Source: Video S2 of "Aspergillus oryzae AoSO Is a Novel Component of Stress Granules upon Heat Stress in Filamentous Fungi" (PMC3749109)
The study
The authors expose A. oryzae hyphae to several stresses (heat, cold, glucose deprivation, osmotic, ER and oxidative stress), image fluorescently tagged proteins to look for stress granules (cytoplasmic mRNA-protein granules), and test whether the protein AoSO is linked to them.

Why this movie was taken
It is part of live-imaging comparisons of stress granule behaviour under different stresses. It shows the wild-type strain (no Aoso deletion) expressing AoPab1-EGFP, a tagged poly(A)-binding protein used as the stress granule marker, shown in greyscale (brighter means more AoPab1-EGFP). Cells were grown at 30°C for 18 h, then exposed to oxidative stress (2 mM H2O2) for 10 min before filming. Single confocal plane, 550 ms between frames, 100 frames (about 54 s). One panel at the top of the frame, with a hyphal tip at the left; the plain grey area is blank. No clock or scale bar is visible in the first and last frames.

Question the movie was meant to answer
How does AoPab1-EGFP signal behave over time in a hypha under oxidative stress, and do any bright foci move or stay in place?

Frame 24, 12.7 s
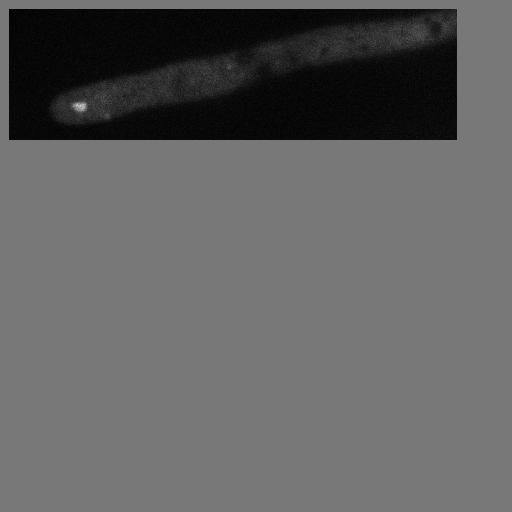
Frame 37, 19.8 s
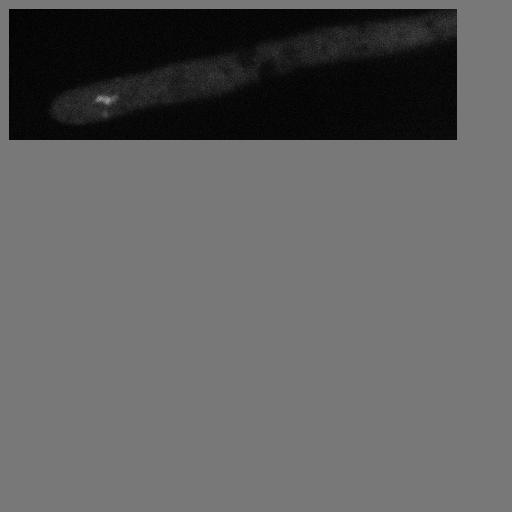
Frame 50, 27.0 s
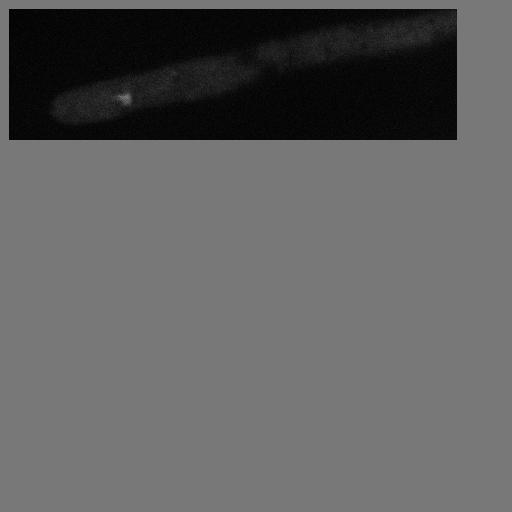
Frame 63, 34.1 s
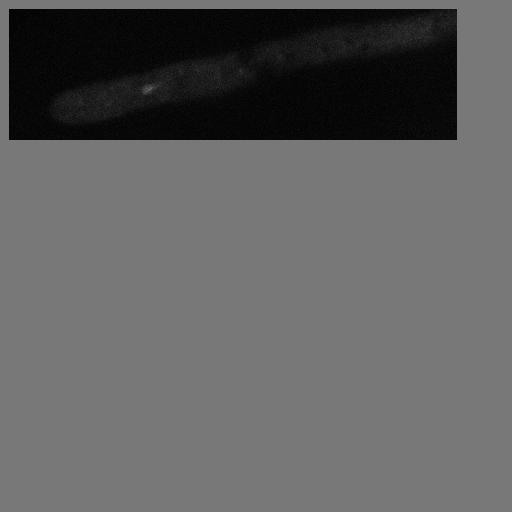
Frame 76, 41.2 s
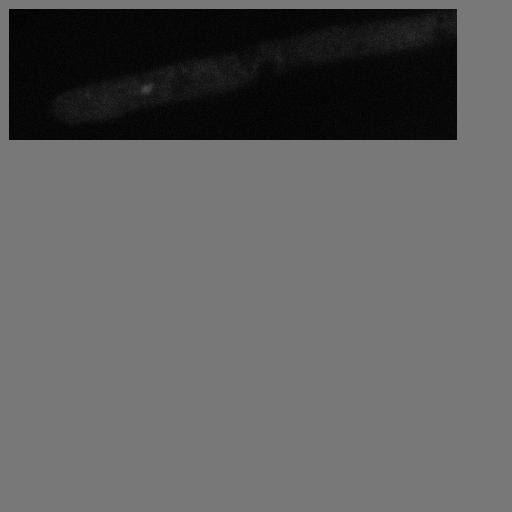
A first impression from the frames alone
The apical AoPab1 granule is released from the tip and travels rearward in runs and pauses. Seen: the brightest AoPab1 focus sits at the extreme apex, leaves at about 11 s, and moves mainly away from the tip for the rest of the movie, while the apex and the large vacuole-like compartments stay put. Smaller foci move in both directions or not at all, so uniform flow is unlikely. Established: microtubules and dynein carry cargo away from the tip in related fungi. Inference: a large apical stress granule can detach from a tip anchor and be hauled as one bulky cargo. The notes say a granule in the heat-stress movie barely moves, so mobility may depend on the stress or differ between hyphae.

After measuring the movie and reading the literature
Stress granule leaves hyphal tip, already reported
In one mould hypha stressed with hydrogen peroxide, a bright mRNA-protein clump leaves the tip and travels backward about three cell widths in under a minute, which is what the authors' own video legend says.

Long-distance export is seen in 1 of 4 movies, as one granule in one hypha, and in 1 of 2 H2O2 movies. The tests that its proposed cause needs (microtubule or actin drugs, a dynein mutant, labelled tracks, inert particles, more long H2O2 movies) do not exist here and could not be run. Cause is therefore untested.

What is seen is solid. The brightest AoPab1-EGFP granule sits near the apex for 11 s, makes one excursion out and back, and then leaves. Over 43.5 s it travels 106 px, about three hyphal widths, while the tip edge moves about 2 px. Two trackers agree to a median of 0.2 px. There is a fast first run, slower runs, and a tipward reversal of about 9 px. Two nearby foci stay within 4-6 px, one goes tipward and others rearward, so bulk flow alone is unlikely, though one dark body creeps 9 px rearward.

Some measurements go against the reading. The steps are persistent (MSD exponent 1.6-1.7), but an unbiased persistent walk of the same step size and correlation travels as far in 3.6% of simulations, and a granule starting at the tip wall can only leave rearward. A true rearward bias is thus weakly supported. Shape does not follow speed, and a faint thread ahead of the granule did not beat the noise.

It did not repeat. In the other H2O2 movie (S1) the granule stays within 4.7 px over 31 frames. That movie is short, and the main granule also stayed within 14 px for its first 20 frames, but every 31-frame window of the main movie shows at least 10 px net displacement. In heat, wild type (S3) moves at most 3.0 px and the Aoso deletion (S4) at most 12.8 px. In Fig 2 and Fig 6A, H2O2-treated hyphae have the large focus near the tip up to 30 min, which partly meets the reader's own refuting condition.

The interpretation is partly supported: active movement is likely; release from an anchor and dynein hauling are guesses. Stress-dependent mobility agrees with the authors' text, but one hypha per condition cannot show it.

The source paper reports the event. The Video S2 legend says the tip granule moved to the subapical region over a long distance, and the Results contrast this with stationary heat granules. The nearest other work opened shows Pab1 on moving endosomes in Ustilago and Woronin bodies hitchhiking in Aspergillus. Only single-granule kinetics are left as new, so interest is low.

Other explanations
1. Persistent but unbiased movement (motors or endosomes in both directions) starting at a wall. For: 3.6% null probability is not extreme, a 9 px reversal, only one granule. Against: 62 rearward to 8 tipward steps. About 25%; still active transport, but not hauling to the rear.

2. Bulk cytoplasmic flow. For: dark body at x=162 creeps +9 px. Against: stationary foci and one tipward focus; texture shifts mostly 0 to +/-2 px per 3.3 s, while an imposed +5 px shift was recovered. Caveat: fixed camera pattern and the cell outline may pull this test to zero. About 8% as sole cause; local flow is not excluded.

3. Passive or confined diffusion. Against: MSD exponent 1.6-1.7, step autocorrelation 0.76. The same tracker gives exponents 0.17 (S1), 0.27 (S3) and 0.86 (S4) for the granules that stay local. About 5%.

4. Actin or myosin-driven movement rather than microtubules. Not tested; about 10%, included within active transport.

5. Photodamage from imaging as the trigger. Departure comes 11 s into heavy illumination. S3, also 100 frames, shows no release, but under heat. About 10% as contributor.

6. Stage drift or tip growth: excluded (tip about 2 px). Different granules swapping focus: <3%, the track is continuous.

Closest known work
Nearest: PMC3749109 (source, opened). Same event, same movie. Left over: only the measured track, the reversal, and the comparison with neighbouring foci, from one granule.

PMC4466420 (opened): in U. maydis hyphae Pab1-Gfp moves bidirectionally on Rab5a endosomes along microtubules. Same: the same class of tagged protein moving in hyphae. Differs: endosome-borne mRNPs in that study, not a large stress granule; other species.

PMC9882315 (opened): A. nidulans Woronin bodies move both ways near the tip by PxdA hitchhiking; long runs 1.7 µm/s and about 4.4 µm; they accumulate at the tip without PxdA. Same: bulky bodies in Aspergillus tips. Differs: membrane-bound, faster, similar numbers each way.

PMC4895713 (opened): U. maydis peroxisomes and lipid droplets show directed transport, active diffusion and polar drift; short directed displacements of 0.20 µm/s. Differs: membrane organelles, no stress granules.

PMC10688622, PMC10840176, PMC11178776 (abstracts only): RNA transport review in fungal pathogens; dynactin and stress granule dynamics in animal cells; tubulin mRNA imaging in A. oryzae.

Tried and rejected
Naive significance of the rearward drift (z=7.4): rejected because steps are correlated; a persistent-walk null gives 3.6%. Phase correlation of local windows: zero everywhere, even where dark bodies visibly move, so not used. First vacuole tracker crashed; redone in a check, losing small rear vacuoles. Faint thread ahead of the granule at frames 66-70: ridge score 0.39 against about 0.25 far ahead, but late noisy frames score as high, so not claimed. Elongation (aspect up to about 2.4) does not follow speed (r=0.06): no evidence of pulling. Tracker validated on the main movie before use on the controls; S4 has low signal (minimum SNR 3.7), so its track may include jumps. S1 last frame matches the mean of the first 31 frames (r=0.98) better than the frame before (0.82), so it looks averaged and was excluded.

